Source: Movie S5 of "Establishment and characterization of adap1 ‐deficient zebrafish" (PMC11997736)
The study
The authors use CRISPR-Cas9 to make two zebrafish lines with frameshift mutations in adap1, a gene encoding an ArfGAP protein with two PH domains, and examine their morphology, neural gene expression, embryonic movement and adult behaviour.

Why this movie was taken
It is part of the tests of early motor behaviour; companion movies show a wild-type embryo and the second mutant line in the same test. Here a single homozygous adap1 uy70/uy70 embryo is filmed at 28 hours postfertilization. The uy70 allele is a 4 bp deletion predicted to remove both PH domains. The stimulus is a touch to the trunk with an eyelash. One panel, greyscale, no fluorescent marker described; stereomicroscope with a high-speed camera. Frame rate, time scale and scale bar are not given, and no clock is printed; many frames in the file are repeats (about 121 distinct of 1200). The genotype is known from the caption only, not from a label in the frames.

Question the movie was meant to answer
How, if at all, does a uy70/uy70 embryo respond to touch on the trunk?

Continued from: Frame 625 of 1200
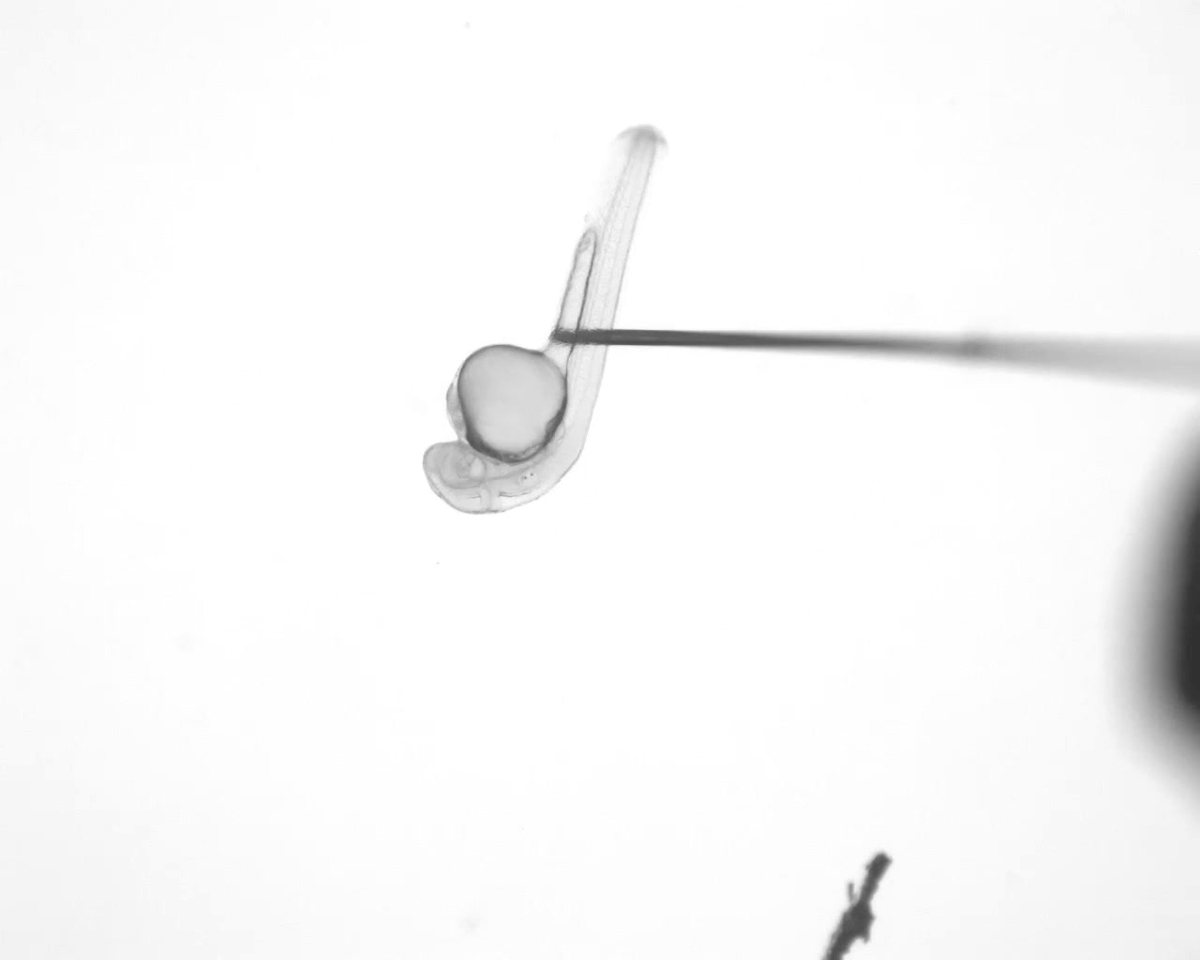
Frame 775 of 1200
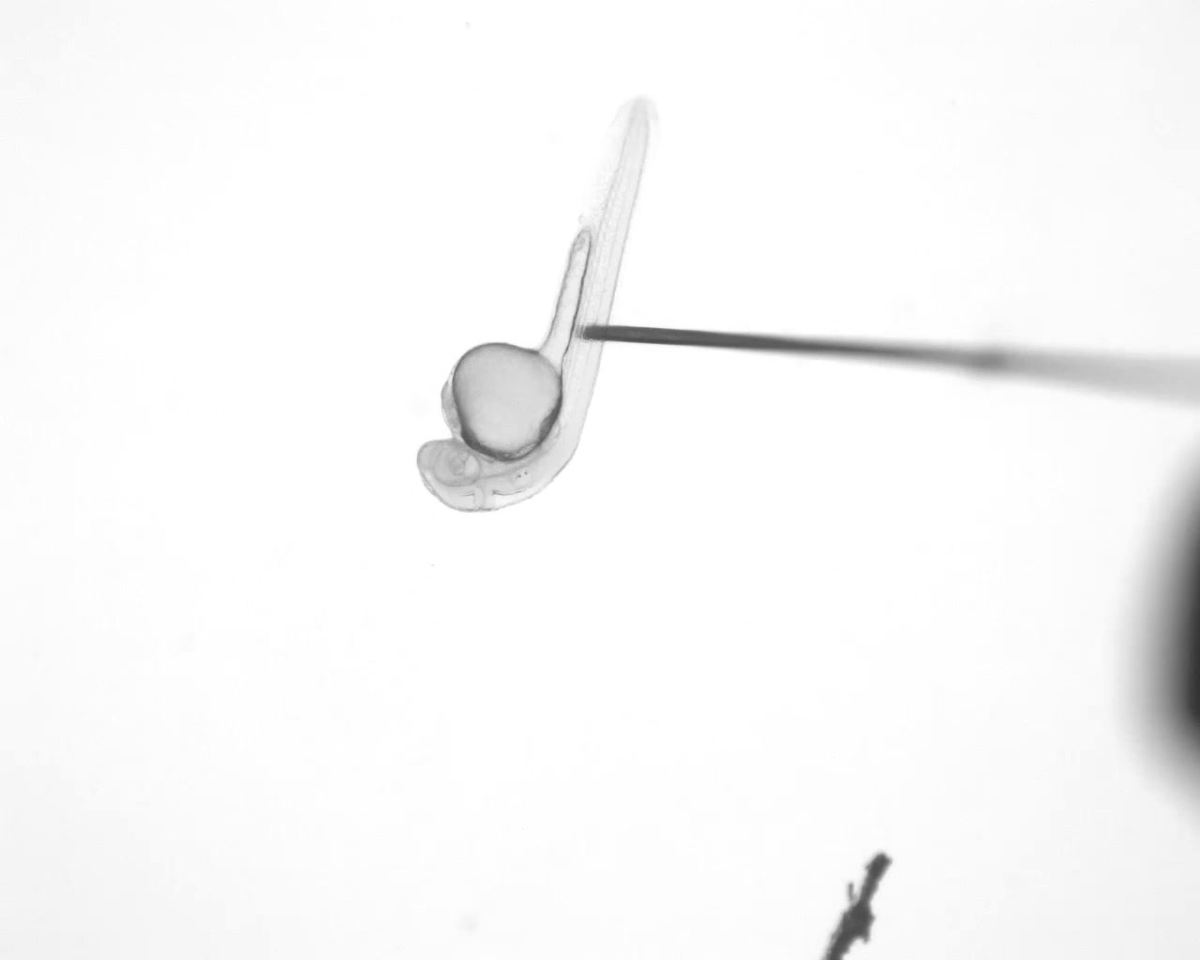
The mutant's trunk and tail are completing their return to rest, with no second bend or swimming beats. The tail appears to lengthen steadily by a small amount while the yolk and head barely move, and the dark, blunt cap at its end fades into a slender tip. The embryo cannot grow at this speed, so the tail is uncurling from a bend that pointed partly out of the image plane, as suspected earlier. This slow, one-way movement without overshoot fits elastic recoil of the notochord and surrounding tissues against water drag; weak residual muscle tone is possible.

The body's last ventral creep stops by about frame 675, together with the advance of the eyelash, which supports the idea that the eyelash was carrying it. After about frame 700 the eyelash slides back across the trunk, yet the embryo does not follow, so the contact grips little in that direction. Withdrawal evokes no visible response, so any stroking of the skin probably leaves Rohon-Beard input below threshold or meets a still-refractory circuit. So far this embryo shows one strong bend and recovery, with little net travel although its head-tail axis has nearly reversed.

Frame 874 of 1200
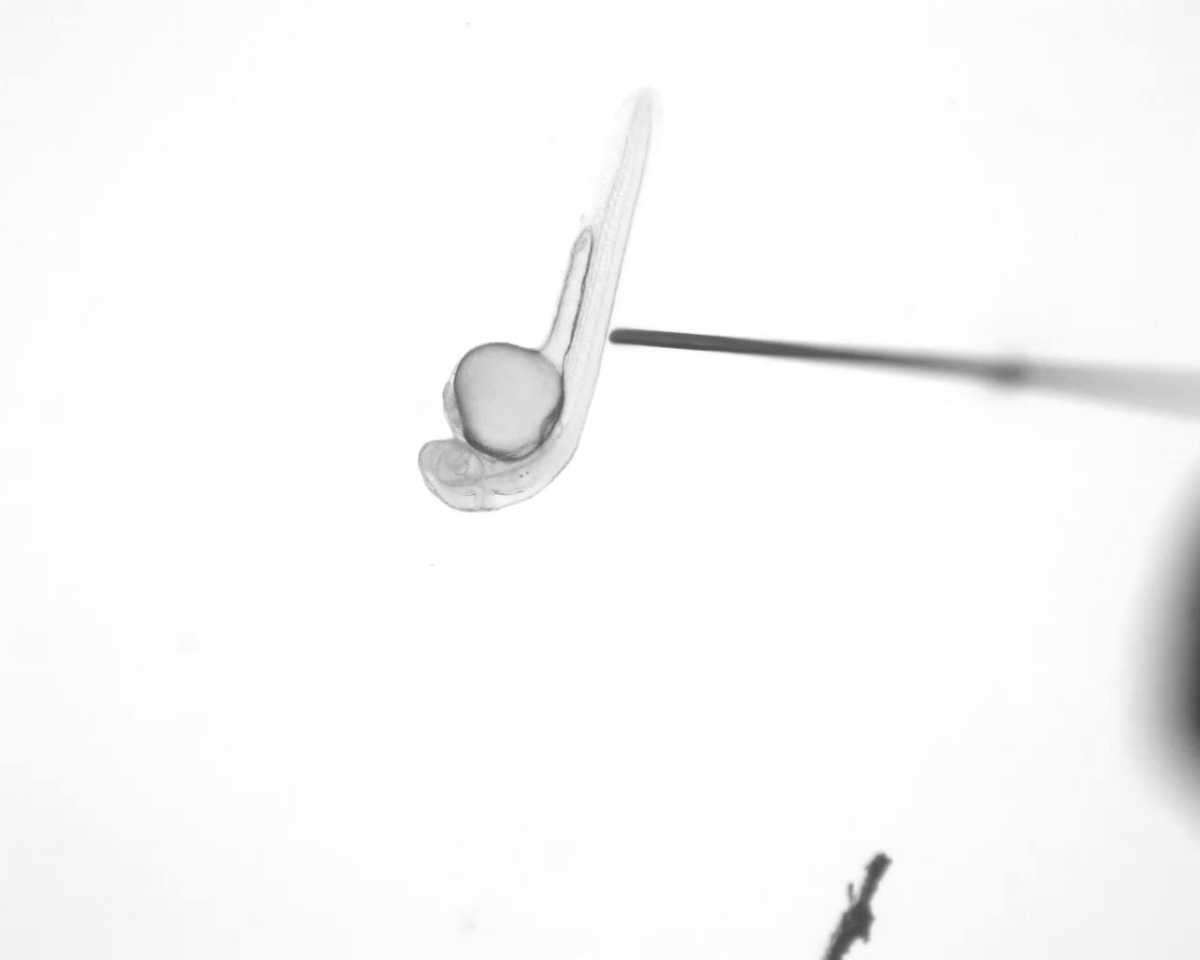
The mutant's motor system stays quiet, and its body has almost finished returning to rest. The tail tip reaches only slightly farther from the trunk than at 775, while the yolk, head and trunk hardly move. The last of the out-of-plane curl is probably being released by elastic recoil, with little or no muscle drive.

The eyelash withdraws steadily across the trunk muscle until its tip lies at the dorsal skin edge, and neither drags the body nor dents the skin. It may have been passing just above or below the embryo, barely touching it. The silence is therefore a weak test of Rohon-Beard sensitivity: these endings may simply not have been deformed, and a refractory circuit is not needed to explain it.

No spontaneous coil, second bend or swimming beat appears, so the strong bend remains the embryo's only clear response, close in time to the earlier push.

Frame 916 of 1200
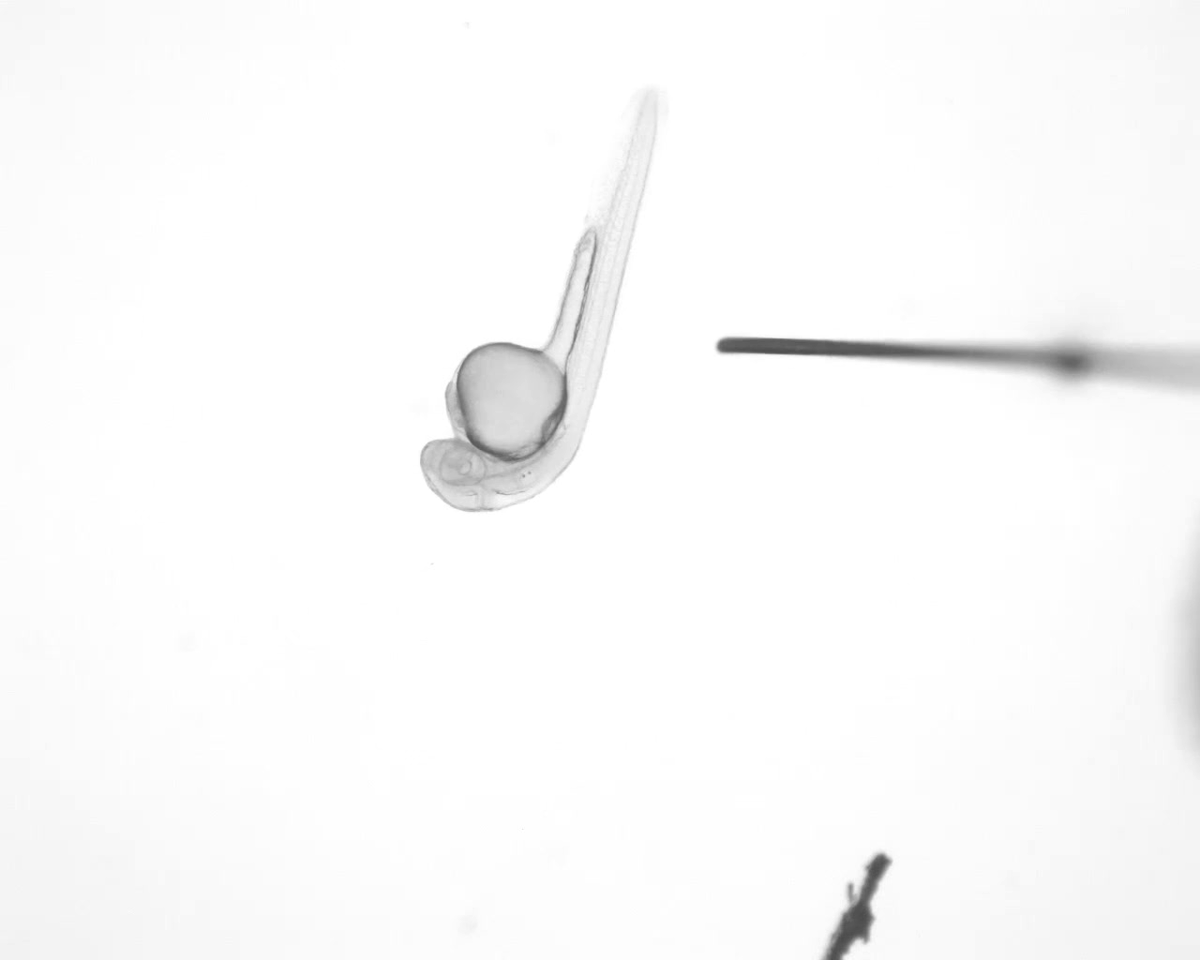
The mutant's motor system stays at rest as the touch ends, and the eyelash leaving the skin triggers no bend. The tip draws away from the dorsal trunk and a widening strip of water opens behind it, while head, trunk and tail keep the same nearly straight shape. Elastic recoil therefore seems to be finished, at least within the image plane. The whole embryo shifts very slightly dorsally, toward the retreating eyelash. Because all parts move together without bending, water drawn along by the eyelash is a better explanation than muscle.

With contact clearly gone, this quiet no longer tests Rohon-Beard sensitivity. It shows only that no lasting motor activity follows the strong bend within this interval: the circuit fired and then switched off. The stillness also fits the low rate of spontaneous coiling known in wild-type embryos at this age. Whether the circuit could respond again would need a second touch.

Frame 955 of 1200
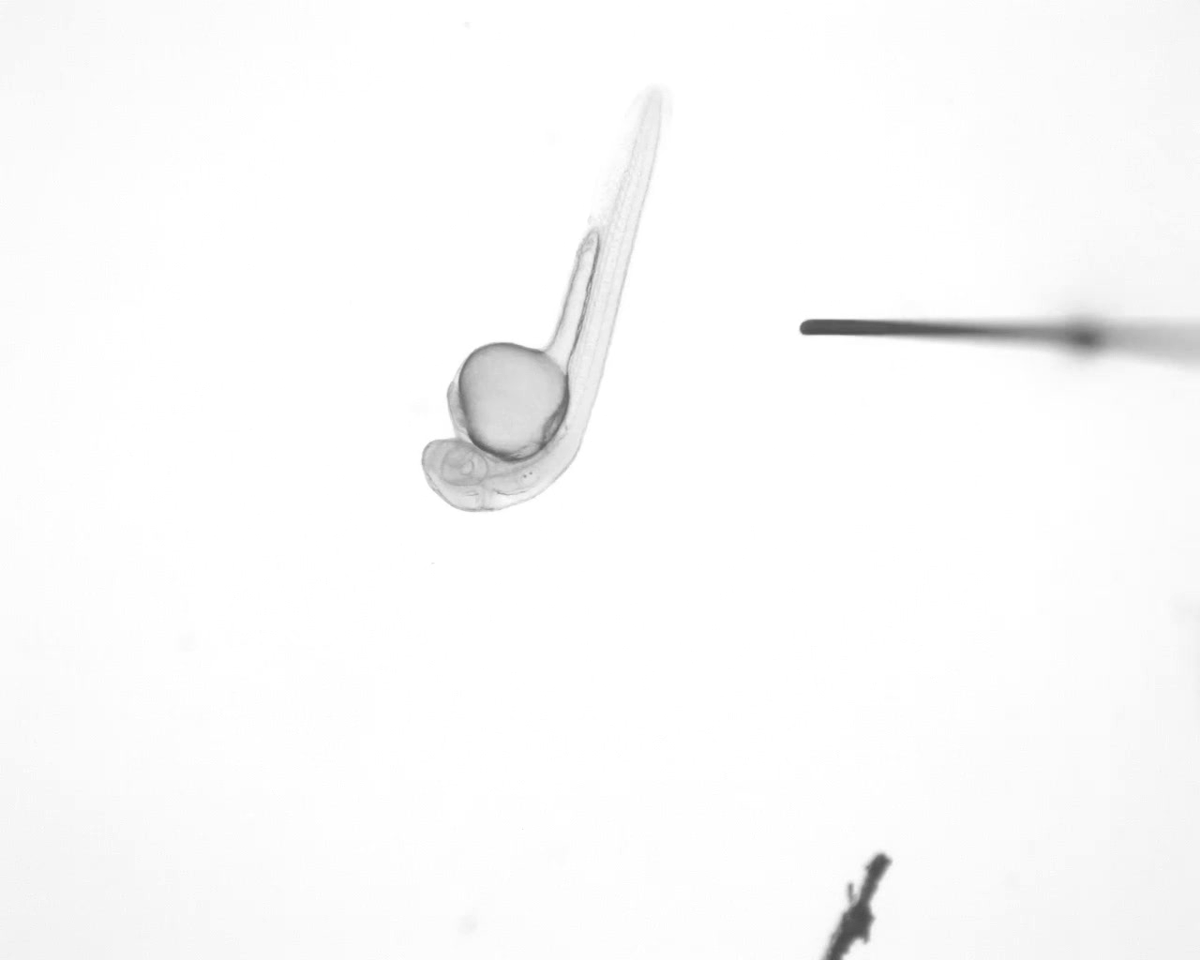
The mutant's motor system stays silent now that the eyelash is well clear of the skin. Head, trunk and tail keep their nearly straight resting shape while the tip retreats to several trunk-widths from the back, so neither a late bend nor a spontaneous coil appears. The whole embryo drifts very slightly further dorsally, after the eyelash, without any change in curvature. This supports the earlier view that dragged water, not muscle, is moving it.

With no touch to drive the Rohon-Beard endings, spinal motor neurons are probably receiving little excitation, and passive tissue stiffness is enough to hold this posture. The quiet adds no new test of sensation. It does extend the post-response baseline, and it makes the single strong bend look like a discrete event tied to the push rather than part of ongoing activity.

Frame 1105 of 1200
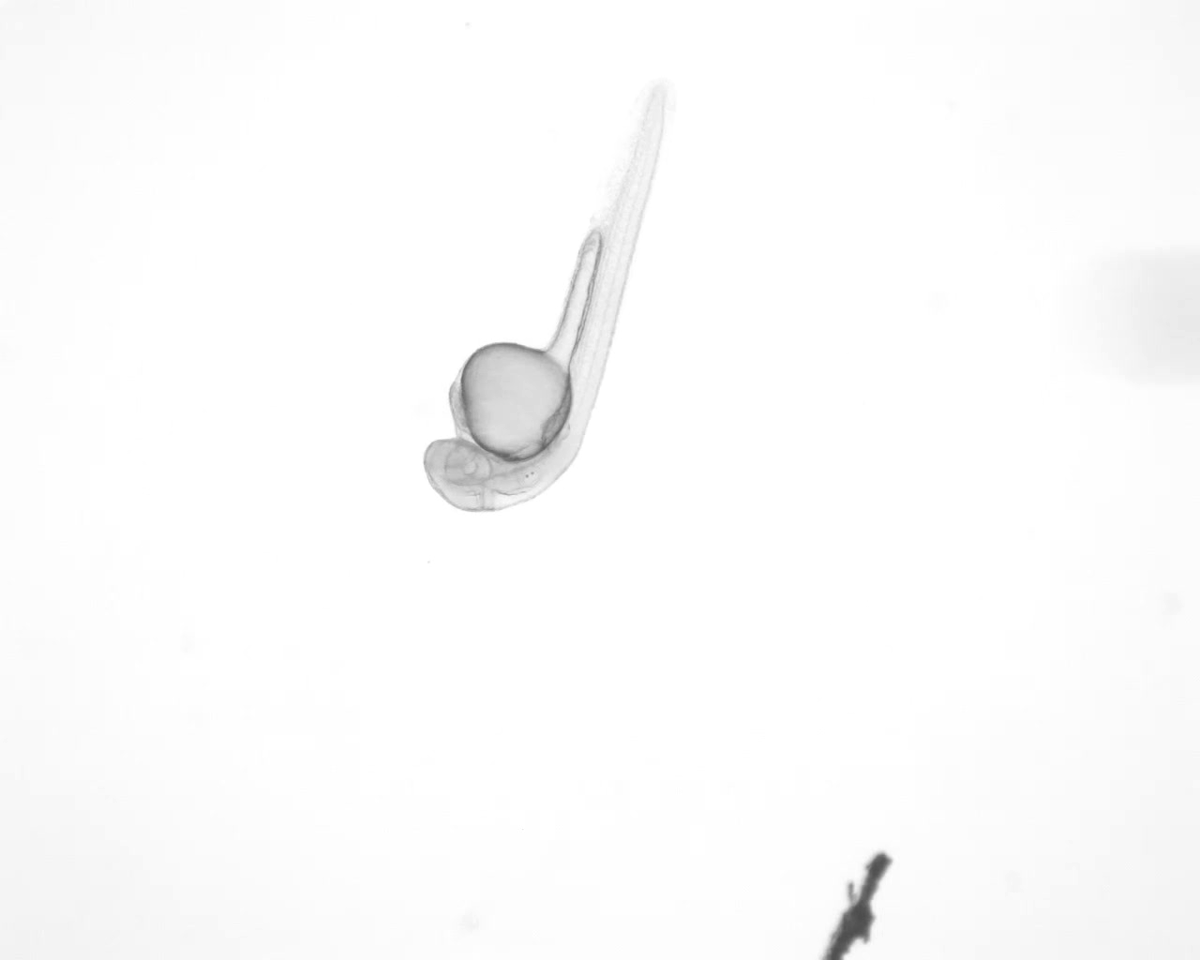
The mutant's motor system remains at rest even as the eyelash leaves the water. Head, trunk and tail keep the same nearly straight shape, with no coil, late bend or swimming beat. The eyelash probably breaks free of the surface between frames 1005 and 1030, when the dark spot marking its entry point reaches the tip and vanishes. Any ripple this sends to the embryo evokes no visible response. That is unsurprising: it probably deforms the skin too little to fire Rohon-Beard endings, and in wild-type embryos flow and vibration sensing are still immature at this age.

The embryo's slight dorsal drift is interrupted once: at about frame 1035, just after the eyelash breaks free, head, yolk and tail all step back ventrally by less than 1% of body length, and the drift then resumes. A shift of the whole body without bending is not a muscle twitch; released water, or a change in how the flattening surface bends light, explains it better. The longer quiet strengthens the case that the strong bend was evoked by the push, without showing whether the absence of swimming reflects loss of the PH domains.

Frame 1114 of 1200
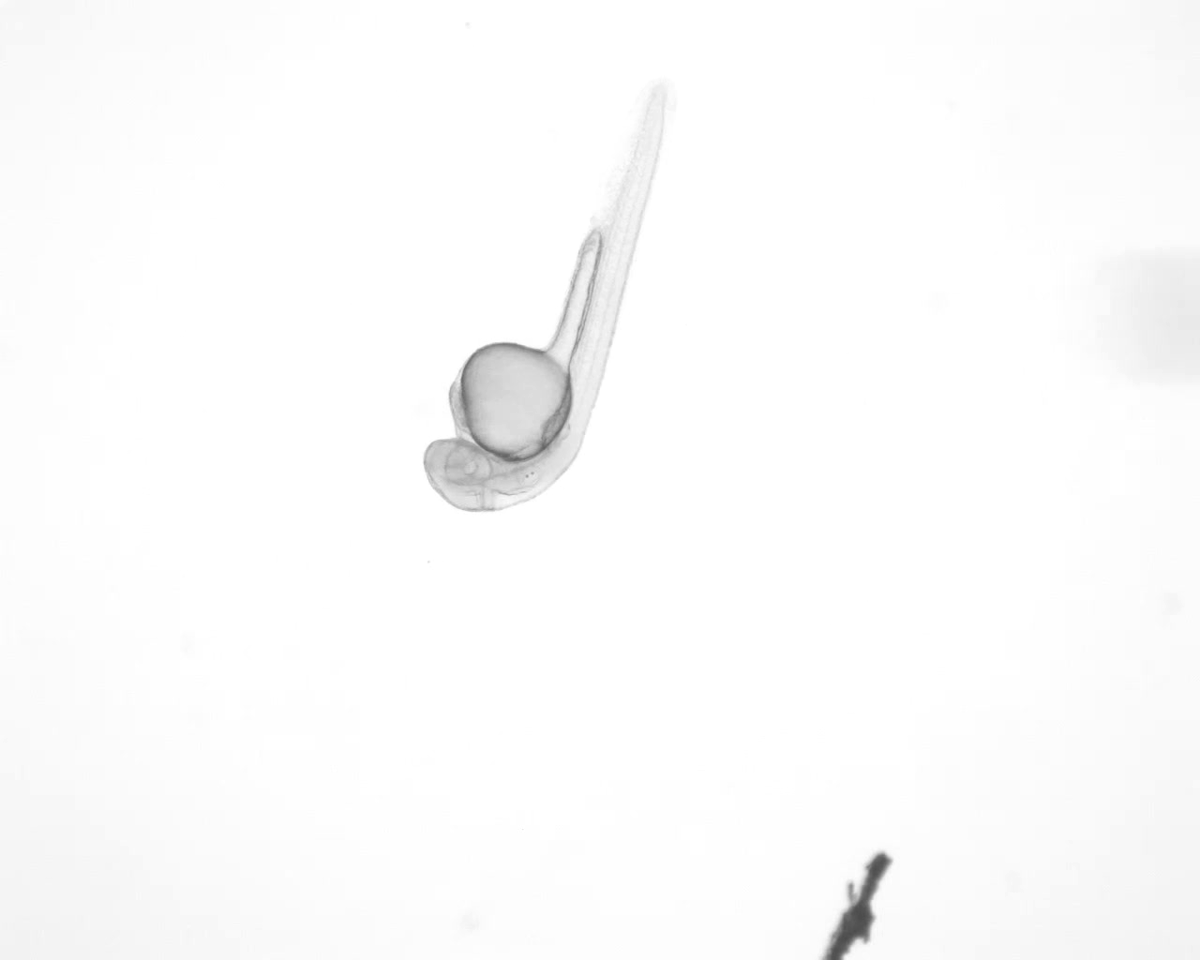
The mutant's motor system does not visibly change. Head, trunk and tail hold the same nearly straight shape with no coil, late bend or swimming beat, and even the slight dorsal drift has no measurable step here. With the eyelash away from the skin, Rohon-Beard endings have no touch to report, so spinal motor neurons are probably near silent and the stiff notochord and surrounding tissues hold the posture.

This interval adds almost no independent evidence, because with so many repeated images it may contain only one new view or none. It cannot show that the drift has stopped, and it says nothing new about whether the circuit could answer a second touch. The conclusion stands: this uy70/uy70 embryo made one strong bend close in time to the push, then relaxed and stayed quiet.

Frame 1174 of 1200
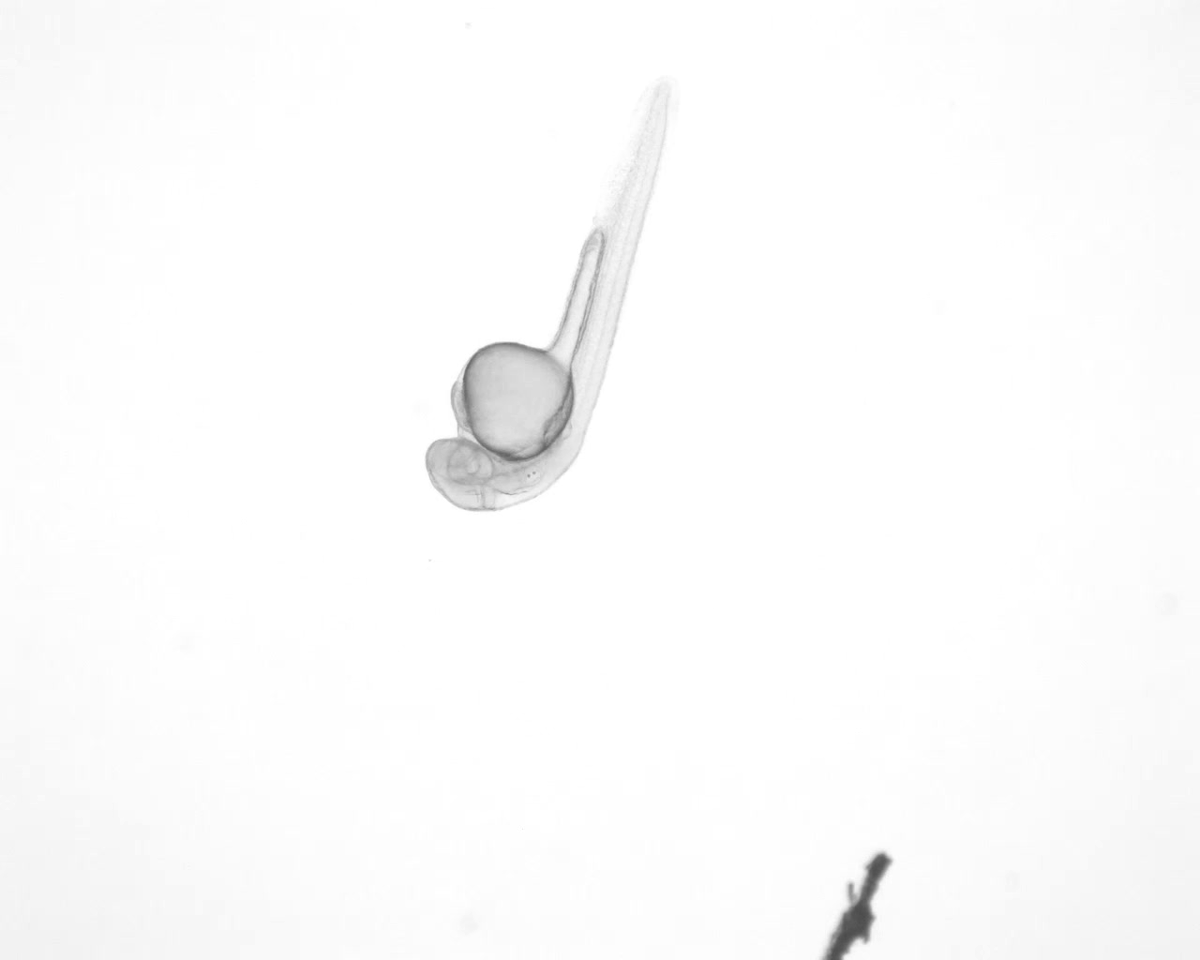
The mutant's motor system stays at rest to the end of this interval, with no coil, late bend or swimming beat. The out-of-focus shadow, probably the eyelash or its holder, leaves the view by about frame 1144, so the embryo now has no visible stimulus. Head, trunk and tail keep their nearly straight shape. The body creeps dorsally by a barely measurable amount, so the drift had not stopped at 1114. Its slow, smooth course without bending still fits settling water better than muscle.

Spinal motor neurons are probably near silent, with the notochord and surrounding tissues holding the posture. This uy70/uy70 embryo can therefore sense the push and drive strong trunk contraction, then return to quiet, so the predicted loss of both PH domains does not abolish the touch response. Whether its threshold, bend speed or ability to swim is normal needs the wild-type comparison, a known frame rate and more embryos.

